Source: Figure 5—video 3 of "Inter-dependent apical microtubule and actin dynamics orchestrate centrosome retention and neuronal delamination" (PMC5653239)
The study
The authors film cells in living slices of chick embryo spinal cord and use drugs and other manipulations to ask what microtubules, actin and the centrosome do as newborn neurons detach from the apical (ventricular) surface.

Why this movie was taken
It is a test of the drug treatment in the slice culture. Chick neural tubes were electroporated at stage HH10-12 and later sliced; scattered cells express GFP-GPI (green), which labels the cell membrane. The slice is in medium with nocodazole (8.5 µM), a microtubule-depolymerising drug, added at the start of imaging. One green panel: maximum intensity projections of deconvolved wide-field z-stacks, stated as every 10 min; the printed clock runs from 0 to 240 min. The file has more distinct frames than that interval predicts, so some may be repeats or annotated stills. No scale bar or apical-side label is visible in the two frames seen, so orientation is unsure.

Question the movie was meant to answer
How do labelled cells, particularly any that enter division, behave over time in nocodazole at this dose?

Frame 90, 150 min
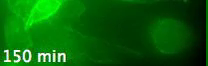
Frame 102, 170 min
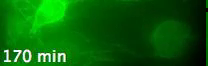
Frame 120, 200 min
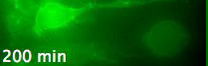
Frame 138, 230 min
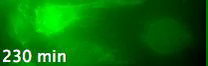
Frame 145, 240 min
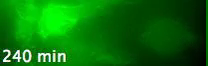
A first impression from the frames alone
Two opposed points draw the arrested cell into a lemon shape along the apicobasal axis, with little loss of width. Frames: at 100-110 min the cell is about as long as wide. From 180 min it has opposed points, and by 240 it is about 1.3 times longer than wide while its width barely changes. No furrow forms. Inference: apical junctions and a basal process or retraction fibres may keep a fixed tension axis through hours of arrest, and show themselves as the cortex softens. If so, the cell keeps apicobasal polarity without needing an intact spindle. Lengthening without narrowing also raises the projected area, so the cell may flatten in depth, swell, or only look larger through blur. Early mitotic slippage is a real alternative.

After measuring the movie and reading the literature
Arrested dividing cell slowly becomes lemon-shaped
One dividing cell, stalled for over three hours by a microtubule drug, slowly lengthened into a lemon shape as its body moved away from the inner surface of the spinal cord; a pointed end still faced that surface, but whether it was attached was not tested.

The causes proposed for this shape change, tension, preserved polarity and a softening cortex, cannot be tested here: there is one membrane label in a projection, and no junction, actin, DNA or cyclin marker. What can be tested is the shape, in one cell.

A chick spinal cord progenitor rounds up at the ventricular surface about 50 min after nocodazole and does not divide by 240 min. The film holds 25 real time points. The length-to-width ratio is 1.15-1.29 from 90 to 170 min and 1.31-1.58 from 180 to 240 min; mean length rises from 46 to 52 pixels and width falls from 38 to 36. Artificial blur can raise the ratio but hardly the length. A second contour agrees on the end state but not on the onset, and the last image is hazy. So late lengthening is real in 1 of 1 cell, with an uncertain start.

The points are not born late: a basal one is present from rounding and an apical taper from about 130 min. The body moves basally, and its gap to the tissue edge widens from 26-30 to 38 pixels. A simple stretched tether fits poorly, however. The tip falls behind the edge at 200-230 min, and the apical half does not lengthen between 130 and 220 min.

In the paper's figure the tip points to the apical line at 4 h and the other nocodazole cell tapers apically. One taxol-arrested cell moves 25 to 32 pixels from its apical spot but stays nearly round. The lemon shape is therefore absent in the 1 testable cell in other movies, and basal movement alone does not explain it. Rounded DMSO cells also show an apical point, so attachment in mitosis is ordinary. Retained attachment with a relaxing body remains my best account, at about 45%; early slippage is close behind. Retained attachment would not prove retained polarity, and the paper reports reduced junctional N-cadherin in nocodazole.

The paper prints this cell only as proof of arrest and does not discuss its shape in the passages read. The nearest work opened shows mitotic cell bodies slipping basally after myosin block in mouse cortex; apical arrest without microtubules is known in zebrafish retina. What is left as new is a slow lengthening in one arrested cell: a small new case of a known kind, needing more cells and a cyclin B reporter.

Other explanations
Not mutually exclusive. 1. Early mitotic slippage, retaking the bipolar interphase shape: about 35%. For: late, progressive, slight narrowing, no furrow, both ends. Against: still a large rounded body at 240 min. Untested: no DNA or cyclin label. 
2. Blur, dimming and deconvolution as sole cause: about 12%. For: dimmer and hazier with time; sigma 5 blur reaches the 180-190 min ratio. Against: blur does not lengthen the cell, and edges at 180-190 min are only 3-6 px wide. 
3. Overlapping process from another cell as the tip: about 12%. The tip is centred on the cell from 130 min on, but a projection cannot exclude this. 
4. Slice deformation: about 10% as sole cause. The tissue edge shifts a few px while the body shifts about 10; tissue shortening is clear in Fig 5-figsupp1A. 
5. Swelling or flattening in depth: not testable without z; the area change is small.

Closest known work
Nearest: PMC5931692 (opened): mouse cortical M-phase somata are pressed apically by basal actomyosin; blebbistatin makes them move basally up to 20 um before cytokinesis. Same: basal movement of a mitotic soma. Differs: myosin block, not drug arrest; no lemon shape in the passages read. 
PMC2791877 (opened): zebrafish retinal progenitors without microtubules (Colcemide) migrate apically and arrest there in M phase. Same: apical arrest. Differs: no slow shape change in the passages read. 
PMC8490981 (opened): HeLa cells exiting mitosis lengthen moderately without a ring after RACGAP1 depletion. Same: lengthening without furrow. Differs: spindle present, single cells. 
PMC3763371 (opened): Ect2, rounding and lengthening at mitotic exit; background. 
PMC10109492, PMC7098889 (abstracts only): slippage. PMC5290330 (abstract only): basal process in mitosis. 
Left as new: only the slow lengthening, over about an hour, of one arrested neuroepithelial cell in nocodazole.

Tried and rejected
Radial gradient contour: mis-traced the dim apical edge at 100-140 and 170 min; its disagreement about onset is reported. Looser contours (25-35%) leak into the halo. Ratios at 50-70 min (1.24-1.51) include the basal process, so the round baseline starts at 90 min. Blur as sole cause disfavoured, not excluded, by simulated blurring. A fixed, steadily stretched apical tether was tested by tip, edge and half-length and is not supported. Retreat as sufficient cause tested in taxol and not supported. No DMSO long-arrest comparison. Movies 5-2, 5-6 and 6-2 have no arrested rounded cell.

